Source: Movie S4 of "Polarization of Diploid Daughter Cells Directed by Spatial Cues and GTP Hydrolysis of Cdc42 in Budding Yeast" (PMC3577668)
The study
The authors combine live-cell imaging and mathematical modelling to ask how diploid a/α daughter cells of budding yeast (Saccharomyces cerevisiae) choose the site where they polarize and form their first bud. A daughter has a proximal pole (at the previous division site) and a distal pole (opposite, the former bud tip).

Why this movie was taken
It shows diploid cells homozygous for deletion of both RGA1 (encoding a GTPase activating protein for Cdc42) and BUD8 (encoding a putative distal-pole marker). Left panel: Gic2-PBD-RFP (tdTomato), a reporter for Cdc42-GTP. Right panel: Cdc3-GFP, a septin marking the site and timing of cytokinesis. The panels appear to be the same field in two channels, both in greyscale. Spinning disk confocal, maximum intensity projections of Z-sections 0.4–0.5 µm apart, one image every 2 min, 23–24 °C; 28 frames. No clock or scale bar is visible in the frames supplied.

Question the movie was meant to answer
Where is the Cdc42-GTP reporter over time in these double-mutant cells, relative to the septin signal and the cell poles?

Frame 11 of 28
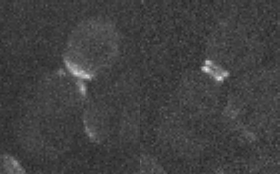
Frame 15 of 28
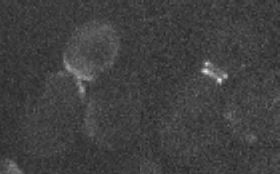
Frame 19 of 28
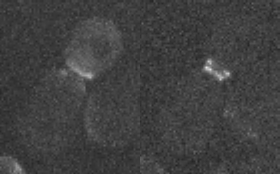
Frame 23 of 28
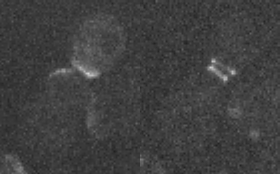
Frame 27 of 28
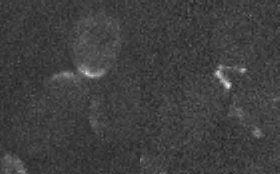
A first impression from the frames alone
Mother and daughter both lack Rga1, yet only the daughter holds active Cdc42 inside her old ring. Seen: the daughter's band lies within her ring, confirmed once the rings open. The mother's patches and later arc lie outside hers, beside the neck. Known: Rga1 is not the only factor reported to restrain Cdc42 at the division site. Inference: the mother may keep a redundant inhibitor or lack a daughter-specific proximal cue, so Rga1 loss alone may not license activation inside the ring.

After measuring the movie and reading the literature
Daughter polarizes inside old ring, mother beside it
In the one dividing yeast pair filmed here without Rga1 and Bud8, at the end of the movie the newborn daughter holds active Cdc42 inside the septin ring left by division, while her mother shows almost none in the measurable half of her own ring and a weaker patch just beside it.

The tests that would establish a rule are missing: many mothers, removal of other inhibitors or of Bud9, and 3D images. What follows concerns one pair of cells.

When a yeast cell divides, its septin collar splits so that mother and daughter each keep a ring. Rga1, an inhibitor of Cdc42, normally stops cells from polarizing inside it. The first reader saw that, in a pair lacking Rga1 and Bud8, only the daughter held active Cdc42 inside her ring.

In 1 of 1 pair this holds for frames 24-28, once the rings open like a V. The daughter's ring arm reaches 157 grey levels; the outer half of the mother's arm 76, against 66 in her cytoplasm (upper bound 72). An arc on the mother's surface beside her ring reads 119, a maximum that is somewhat inflated. The mother's arm is therefore nearly, not wholly, dark, and her ring near the hinge cannot be read. Shifts favoured by the background keep the order; an opposite shift raises her arm to 87, still far below the daughter's.

In frames 10-23 the claim goes beyond the pixels. The band lies between the two septin planes, nearer the daughter, and the septum's two membranes cannot be separated. The right-hand streak touches a third cell and may not be the mother's.

No other movie repeats it cleanly. An rga1 pair (S2) has a daughter band and a mother shoulder, but uncertain alignment prevents placing the late mother arc. The wild-type and bud8 movies lack lasting signal inside the daughter's ring, consistent with a need for Rga1 loss.

The source paper reports the daughter half, in eight of eight movies at the proximal pole. Its Figure 5 shows this very pair, mother arc included, without comment. It also says that some mothers without Rga1 bud repeatedly within the birth scar, which speaks against a strict mother-daughter rule.

The plainest reading, which is inference, is that diploid mothers may choose a site beside the division site anyway, while Bud9, the proximal marker, lies on the daughter side of the neck. A redundant inhibitor is possible: Gps1 acts in parallel to Rga1, although later work ties the related Nba1 cue to Rga1 itself. Chance in a single pair is a serious rival.

I judge the late-frame asymmetry real in this pair, the mechanism untested, and the finding a small addition to known biology. Scoring the mothers in the authors' eight movies would decide whether it is a rule.

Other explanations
1. Chance or timing in one pair, about 25%. The source says some rga1 mothers rebud within the birth scar, which speaks against a rule; the movie ends before a bud or new septin ring forms on this mother's arc.
2. Redundant inhibitor on the mother side, about 15%. For: Gps1 restrains Cdc42 at the old neck in parallel to Rga1, and gps1 rga1 cells rebud inside the old neck more than single mutants. Against: nothing I read shows it to be mother-specific, and a later review argues that the Nba1/Nis1 cue acts through Rga1 itself.
3. Optical or ownership error, about 10%. For: daughter spill-over at the hinge, projected stacks, and dependence on channel alignment. Against: the outer mother arm stays at 74-76 for the alignments favoured by the background. Not excluded for frames 10-23.
4. Competition, in which the mother's outside patch drains the polarity pool: compatible with any of these, untested.

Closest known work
Nearest: PMC3577668 (source, opened): same pair in Fig 5; reports the daughter inside her ring but does not contrast the mother. PMC3582507 (opened at passages): symmetric and asymmetric Gic2-PBD-RFP after ring contraction in wild type, gps1 and rga1, and a Gps1 brake parallel to Rga1, which anticipates the redundant-inhibitor idea; the passages read do not compare mother and daughter ring interiors, and its Fig 4C could not be viewed. PMC7328677 (review, opened at passages): Rga1 with Nba1 prevents reuse of division sites; mothers and daughters differ in first-G1 length in haploids. PMC4951512 (opened, no keyword match). The original Rga1 paper (ref 34 of the source) was not found; a guessed id was not in the open collection; it may hold mother/daughter counts. Left as new: only the unremarked mother-outside/daughter-inside contrast in one pair.

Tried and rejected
Assigning the band to one cell before separation: failed, it peaks between the rings. Using S2 as a repeat: failed, its channel offset is too uncertain; its mother arm was not quantified for that reason. Channel offset as the cause in S4: rejected for the offsets favoured by the background, weaker for the opposite shift. Nine literature searches found no open paper scoring ring interiors separately for mothers and daughters; they match only titles and abstracts, so absence is weak evidence.

